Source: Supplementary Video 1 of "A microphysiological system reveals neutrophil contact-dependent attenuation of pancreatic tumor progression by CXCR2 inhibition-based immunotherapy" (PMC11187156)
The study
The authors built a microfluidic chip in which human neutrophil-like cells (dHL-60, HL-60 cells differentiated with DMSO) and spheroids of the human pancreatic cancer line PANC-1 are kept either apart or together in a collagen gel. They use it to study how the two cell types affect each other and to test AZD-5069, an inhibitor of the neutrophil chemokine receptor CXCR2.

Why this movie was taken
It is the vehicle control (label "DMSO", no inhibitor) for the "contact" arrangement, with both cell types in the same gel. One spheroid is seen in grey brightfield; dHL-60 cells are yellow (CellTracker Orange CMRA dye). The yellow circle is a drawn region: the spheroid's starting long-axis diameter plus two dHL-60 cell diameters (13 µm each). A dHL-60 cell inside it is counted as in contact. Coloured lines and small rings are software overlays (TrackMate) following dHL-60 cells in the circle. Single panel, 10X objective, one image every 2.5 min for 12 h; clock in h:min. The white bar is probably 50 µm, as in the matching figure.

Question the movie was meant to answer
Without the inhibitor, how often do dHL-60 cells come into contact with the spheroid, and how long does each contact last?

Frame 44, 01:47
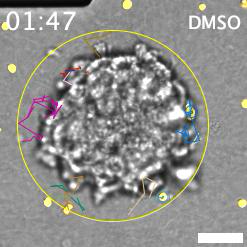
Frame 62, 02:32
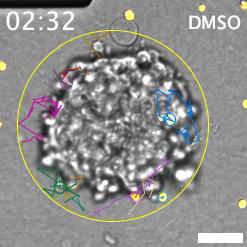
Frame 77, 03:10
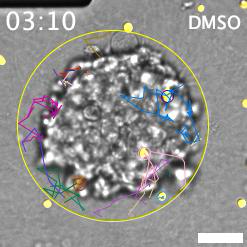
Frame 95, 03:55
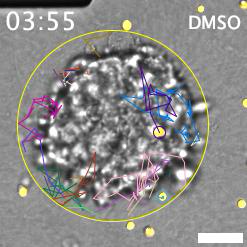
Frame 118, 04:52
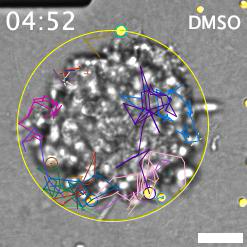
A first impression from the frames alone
The probable invading PANC-1 cell leaves from close to the spot where a dHL-60 cell had dwelt. Seen: the right-hand dHL-60 cell holds for about 20 min to 01:47, and patrols the same quadrant for hours. By 03:45 a refractile body pokes out of the rim within roughly 10 to 15 µm of that dwell site, lengthens, and has separated by about 06:10. A bright patch was already present in the rim there when the dHL-60 cell arrived. Inference: neutrophil proteases or signals could loosen one tumour cell, or the dHL-60 cell could have been drawn to a tumour cell already altered. This is one event, and the inhibitor-treated spheroid in my summary also extended a right-hand process, so chance remains strong.

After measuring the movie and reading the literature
Tumor cell exits where an immune cell paused
In one event in one movie, a neutrophil-like cell rested for about half an hour on the spot where a tumor cell soon began to emerge, but a bright bump had already been there, and 8 outgrowths in this spheroid show no link to earlier contact beyond chance.

First, what could not be tested: the movie set has no spheroid without dHL-60 cells, no protease inhibitor and no tumor marker. Whether contact caused anything is untested, and all that follows concerns one event in one spheroid, plus one inhibitor-treated comparison.

The coincidence is real and tighter than described. A dHL-60 cell stopped on the right rim at about 01:25-01:57. About 15 minutes after it left, a small refractile bump was visible within about 5 µm. It brightened, became a rod by 04:47 and moved outward. Detachment by 06:10 is only partly right: a dim stalk lingered around 05:00, a second bright body filled the same root, the two nearly touched near 08:00, and they were clearly apart from about 08:37. That the body is a PANC-1 cell is inference.

The spot had been active before. A bright bump stood there from about 00:35, before any dHL-60 cell reached it, and faded by about 01:05. A spike projected from that side in the first frame. Because the early bump vanished for some frames, I cannot show that it is the same structure, so the reader's refutation condition is approached, not met.

Does contact position predict outgrowth position? Across 8 outgrowths, earlier dwell was at chance (p=0.47), and 12 choices of angle and time window gave p=0.24-0.56. The same test recovered planted associations in 72% of runs, so its power is moderate. Four of 8 outgrowths had more earlier dwell than expected and four had less. Of 9 sustained dwell runs, 3 had a later outgrowth within 10 degrees and a fourth was borderline, against about 37% of rim angles expected. In the inhibitor movie, the one right-hand process followed no excess dwell.

Some measurements run against my reading. This event alone had 12 earlier detections against 4.4 expected, reached by 12% of angles. Thin processes also rose near two other dwell sites. A weak effect therefore remains possible.

The paper shows that dHL-60 contact raises whole-spheroid invasion (Fig 4), that spheroids invade without dHL-60 cells (Fig 4; S8), and shows this spheroid in Fig 6. It does not, in what I read, compare contact and outgrowth positions. Elastase loosening pancreatic monolayers within three hours is published.

Verdict: an ordinary outgrowth on a protrusive side with a chance visit (about 72%). Attraction to an altered site (about 14%) and local loosening (about 9%) are not excluded.

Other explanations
1. dHL-60 cell drawn to an already altered or protruding tumor cell: about 14%. For: early bump and bright patch precede arrival. Against: bump had faded before arrival; dwell map at chance.
2. Local contact or protease loosened that cell: about 9%. For: order, about 5 µm distance, thin processes near two other dwell sites, published elastase effect on pancreatic monolayers. Against: pre-contact bump (1 of 1 event), chance-level association in 8 outgrowths, 5 of 9 dwell runs with no outgrowth within 10 deg.
3. Emerging body is not a PANC-1 cell, or is an out-of-focus effect: about 5%. Against: it is undyed, slow, elongates steadily and leaves the rim. No marker or z-stack of this movie excludes it.
Artefact checks: chip corner stable to about 0.3 px. Image contrast rises over time, so focus could affect bump visibility.

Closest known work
Nearest opened: PMC3514849 (passages): neutrophils or their elastase loosen pancreatic cancer (T3 M4) monolayers within 3 h with loss of E-cadherin. Same idea and timescale; differs in being bulk, many neutrophils, monolayer, no single contact site.
PMC11187156 (source, opened): same movie; whole-spheroid invasion promoted by dHL-60 contact; no spatial matching.
PMC9324761 (abstract in search only, not opened): neutrophils promote glioblastoma migration after biopsy.
PMC10605924 (abstract in search only, not opened): cancer spheroids extend long protrusions in collagen.
Left as new: only one unreplicated spatial coincidence, with no association above chance.

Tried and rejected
My first draft said that other long dwells had no outgrowth beside them. That was too strong: closer views show thin processes near two of them, so I withdrew it.
Phase correlation on a background patch for drift: rejected, moving cells dominate; chip corner used.
The yellow-cell detector misses cells under overlays (9 of about 13 frames at the root), so dwell is relative only; the near-immobile lower-right cell was excluded from the main test, and including it did not change the first version (p=0.70).
Automatic outgrowth detection outside the circle gives late onsets and repeats; outgrowths were merged by hand and one onset corrected.
Top-rim dwell by fixed point failed because that cell drifts along the rim.

